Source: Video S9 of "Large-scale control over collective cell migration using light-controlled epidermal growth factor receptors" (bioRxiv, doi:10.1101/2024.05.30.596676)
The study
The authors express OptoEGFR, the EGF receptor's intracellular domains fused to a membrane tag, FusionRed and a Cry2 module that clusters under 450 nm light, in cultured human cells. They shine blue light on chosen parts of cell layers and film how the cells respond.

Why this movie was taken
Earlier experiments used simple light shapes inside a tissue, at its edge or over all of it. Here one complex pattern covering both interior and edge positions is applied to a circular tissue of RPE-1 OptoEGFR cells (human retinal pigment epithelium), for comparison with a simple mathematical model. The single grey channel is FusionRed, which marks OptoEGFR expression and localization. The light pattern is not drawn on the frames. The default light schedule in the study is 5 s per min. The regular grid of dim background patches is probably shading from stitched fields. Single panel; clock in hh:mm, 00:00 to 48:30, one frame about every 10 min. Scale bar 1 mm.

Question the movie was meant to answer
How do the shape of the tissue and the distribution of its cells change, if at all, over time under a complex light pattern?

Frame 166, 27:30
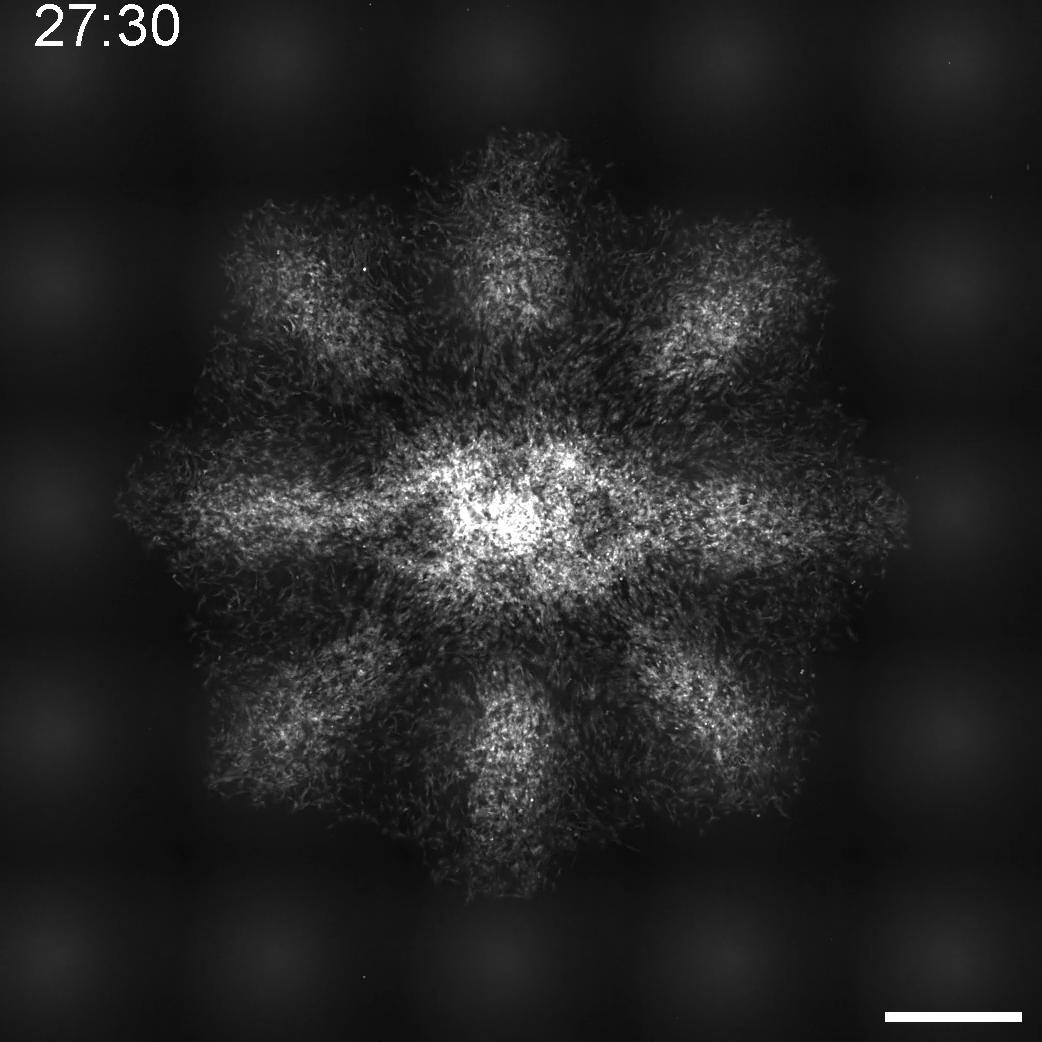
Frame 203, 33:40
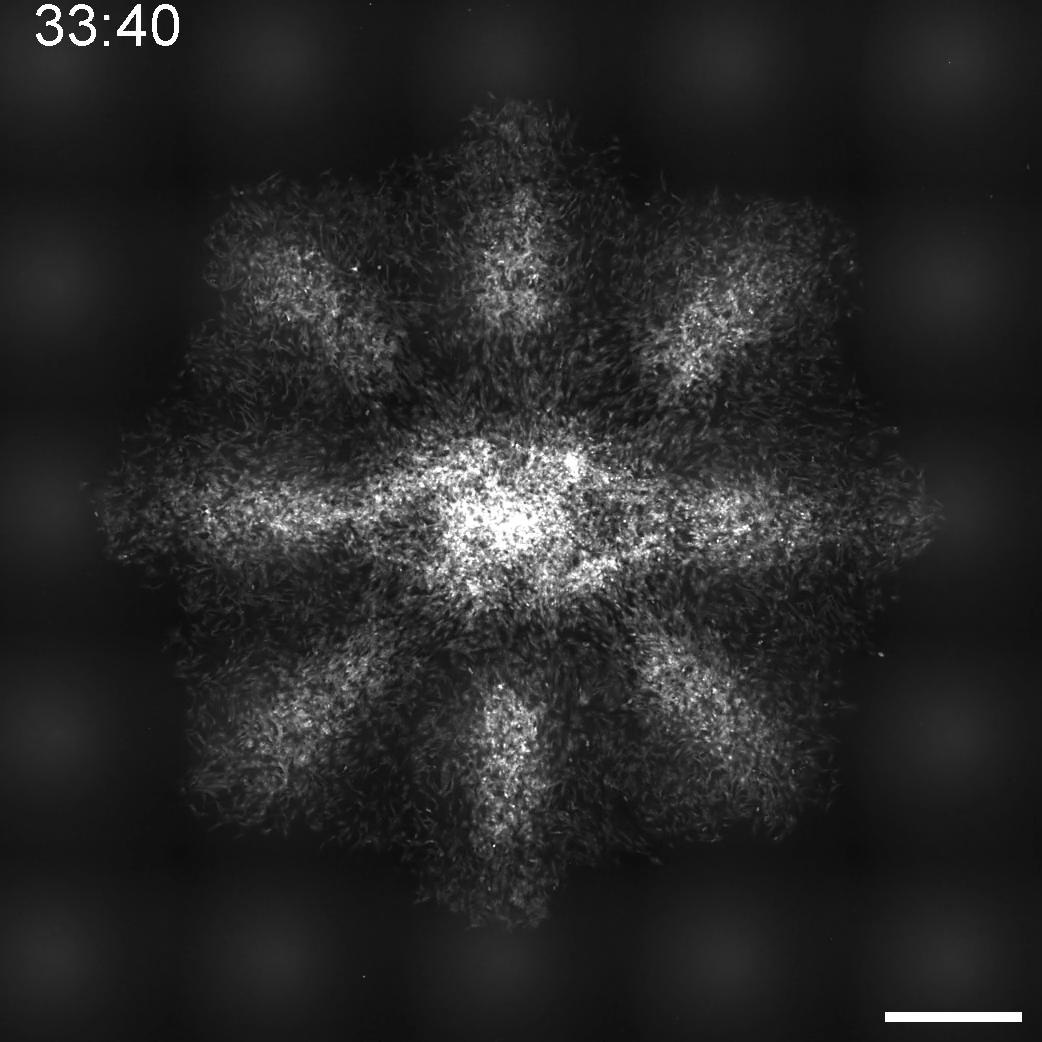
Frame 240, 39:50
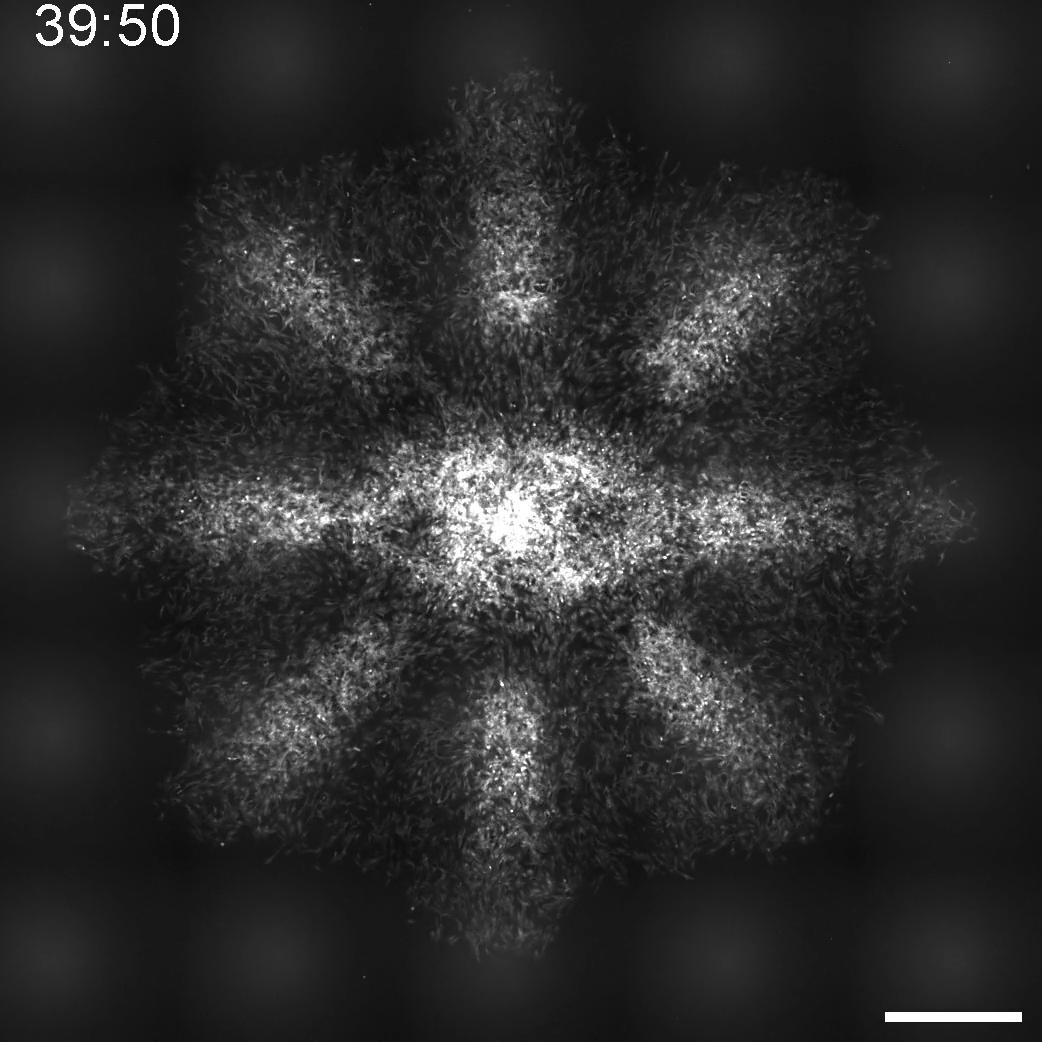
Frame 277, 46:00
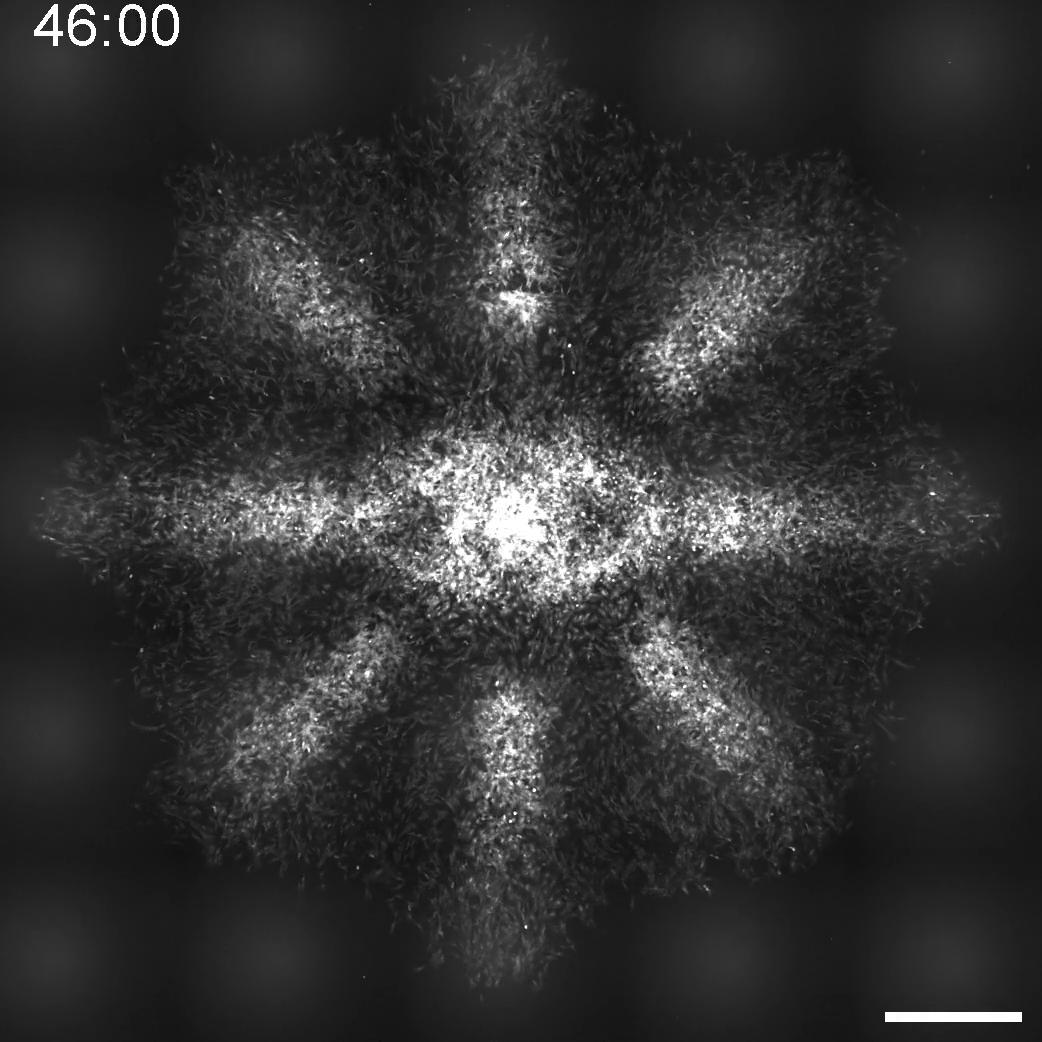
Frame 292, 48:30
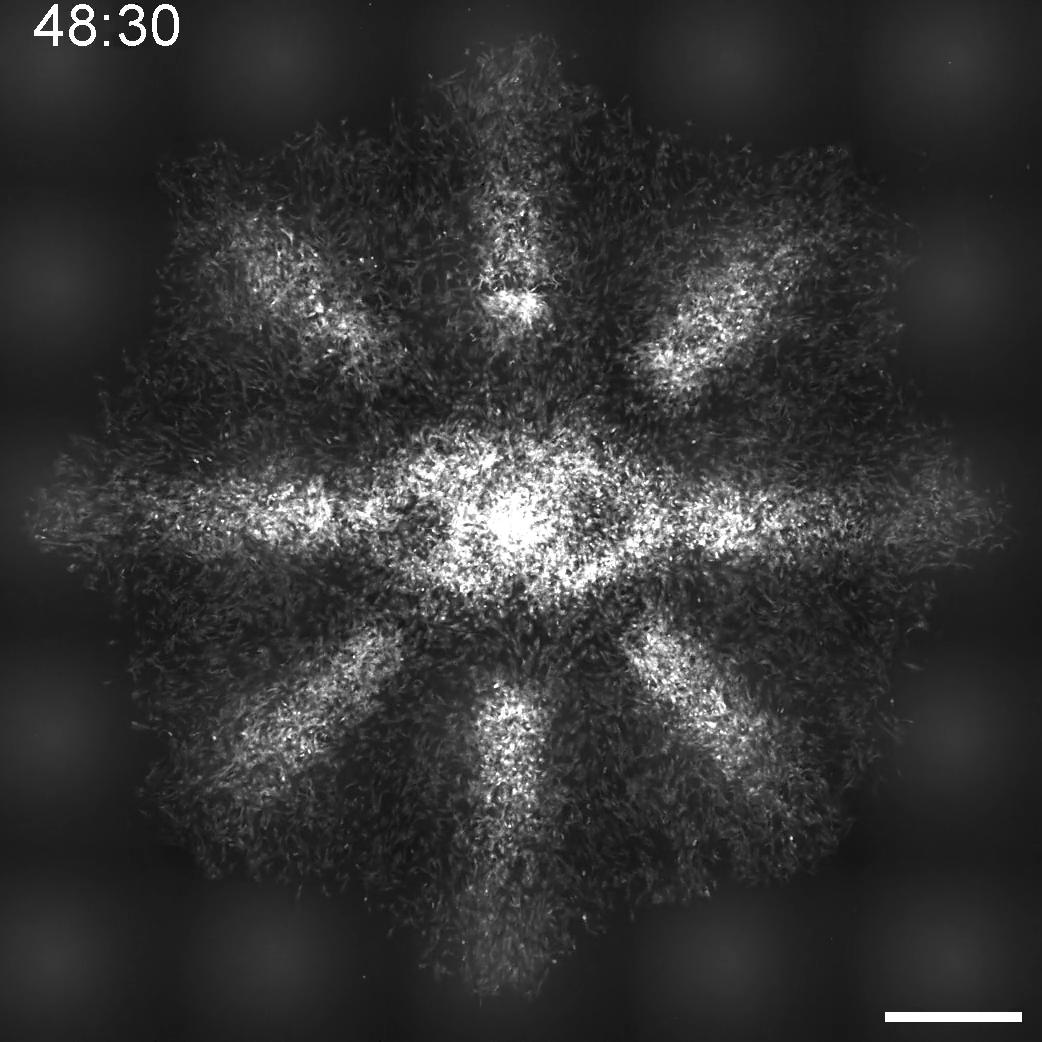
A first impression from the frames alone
A bright-rimmed dark gap opens inside one spoke and a compact clump stays fixed beside it. Seen: from about 36:00 cells brighten at the inner end of the upper spoke. By 38:40-42:50 they form a crescent curving round a small dark gap, and the crescent condenses into a very bright, stationary clump by 46:00-48:30. The lower spoke shows no such gap or clump. The earlier notes measured cells on the ring side drifting toward the clump and cells beyond the gap moving away. The bright rim around a dark hole resembles the rimmed hole in the core at 00:00. Inference: the stretched sheet may have torn or partly detached where the stream parts, with the rim retracting into a piled-up aggregate. If so, light-guided outflow can bring a monolayer to a mechanical failure point. Jamming of arriving cells, a dead cluster or a highly expressing clone could look similar.

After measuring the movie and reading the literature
A gap opens in one of eight arms
In 1 of 8 light-guided arms of one cell sheet, a thinned gap crossed by strands of cells opens beside a pile-up that has stopped moving; outward flow slows in all the arms, so slowing alone does not explain the gap.

A circular sheet of RPE-1 OptoEGFR cells was lit with an eye and eight bars that start inside the tissue and run past its edge (Fig. 5B). Cells are drawn in at the inner end of each bar while the front moves out along it.

What is seen. In 1 of 8 spokes, the upper one, a dark band opens outside a bright mass. With the same shading-corrected measure on every spoke, its dark fraction reaches 0.40; the other seven stay at 0.04 or below, and the result holds at three thresholds. The band is crossed by stretched strands and is not one clean hole. The mass is flat-topped and its outer edge stays in place: 17 of 21 readings lie within two pixels. It brightens, but ends only about 13% above the lower spoke's matching box, and the right spoke's inner profile peaks higher. The gap is the unusual part. I found no seam, shading or clipping explanation.

When. Cells crossed this line at 31-35 µm/h early in the movie, slowed to about 10, and stopped at about 26:30, some 9.5 h before the reader's start frame. Cells behind kept arriving and cells ahead kept leaving.

What went against a simple cause. Flow slows in all eight spokes, and at least three others reach a divergence as high as or higher than the upper spoke's without opening a gap. Stalled or parting flow is therefore not enough. Divergence lasts longer in the upper spoke, but that may follow from the gap. The stretched-sheet tear with a retracting rim is not supported: the edge does not recoil and the band opens gradually. Slow loss of contacts without recoil remains possible.

The most likely reading, at about even odds, is an ordinary light-boundary pile-up plus an unidentified local trigger. A substrate or stencil mark is the main candidate: the edge is straight, fixed and 40-60 µm outside the original tissue edge, and a Pluronic-treated stencil was used. Early free crossing, and the lack of a similar step in the other spokes, argue against a simple barrier. Cause, thickness, tension and cell death are untested; there is no nuclear channel, z-stack or replicate.

The paper measures pile-up at light boundaries, models a peak at spoke inner ends, and shows this clump without comment in Fig. 5C. I found no mention of the gap in the passages read or in the supplement. Holes in flowing layers and active dewetting are known under other conditions. What is left is a single local case.

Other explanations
1. LOCAL SUBSTRATE OR STENCIL-EDGE FEATURE as the main cause (about 30%; it could also be the unknown trigger). For: gap in only 1 of 8 spokes with shared flow; a straight, fixed edge 5-8 px (40-60 µm) outside the frame-1 tissue edge; seeding used a Pluronic-treated stencil on fibronectin; a weak row discontinuity continues left of the spoke (z -2.57). Against: cells crossed this line at 31-35 µm/h at frames 80-100, slowing to about 10 by 140-160; the edge is flatter than the initial arc; no step of this size at the initial edge in the other 7 spokes; illuminated S5 shows none. Untested: no image of the substrate.

2. RUPTURE WITH RIM RETRACTION (about 8%). For: gap next to a dense mass. Against: edge stationary, gradual opening, strands persist. Untested: tension, traction.

3. DEAD CLUSTER, BRIGHT CLONE OR LOCAL CELL LOSS (about 10%). For: no nuclear or death marker to exclude it. Against: ordinary texture before the stall, gradual brightening, no travelling bright patch in the kymograph.

4. IMAGING ARTEFACT (about 2%). Against: gap lies near a tile centre, not a shading minimum; survives shading correction and three thresholds; row discontinuity strong only inside this spoke (z -5.42; equivalent rows in other tiles 0.0 to -1.9).

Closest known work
Nearest opened: the source preprint 10.1101/2024.05.30.596676. Same movie; pile-up at light boundaries is measured and modelled. Left as new: one gap beside one pile-up in one spoke.
PMC13469578 (opened, passages): model of persistent holes opened by flow and local strain in monolayers, and MDCK experiments it cites. Same: a hole in a flowing layer. Differs: low friction or soft substrate; high friction prevents holes; here RPE-1 on coated glass.
PMC8514103 (opened, passages): RAS-driven active dewetting of MCF10A into 3D aggregates. Same: layer to dense mass. Differs: whole-island retraction.
Not opened, search result only: PMC11525174 (rupture of stretched monolayers), PMC8962779 (electrically guided epithelia), PMC4831833 (stencil-confined monolayers).

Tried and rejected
Stall or divergence as sufficient cause: rejected by the eight-spoke test.
Stitch seam: no matching line in other tiles; the late folded average dips slightly (mean z -0.97), which includes this spoke's own rows.
Exact match to the initial edge: a smoothed estimate agreed to about 3 px, a sharper one gives a 5-8 px offset and different curvature.
Ring scar at the initial edge: not general.
Exceptional clump brightness: only about 13% above the matching lower-spoke box; the right spoke's inner profile peaks higher, near the core.
Retracting rim: no recoil.
Light-bar position was estimated by eye from Fig. 5B, so distances to the light boundary are approximate.

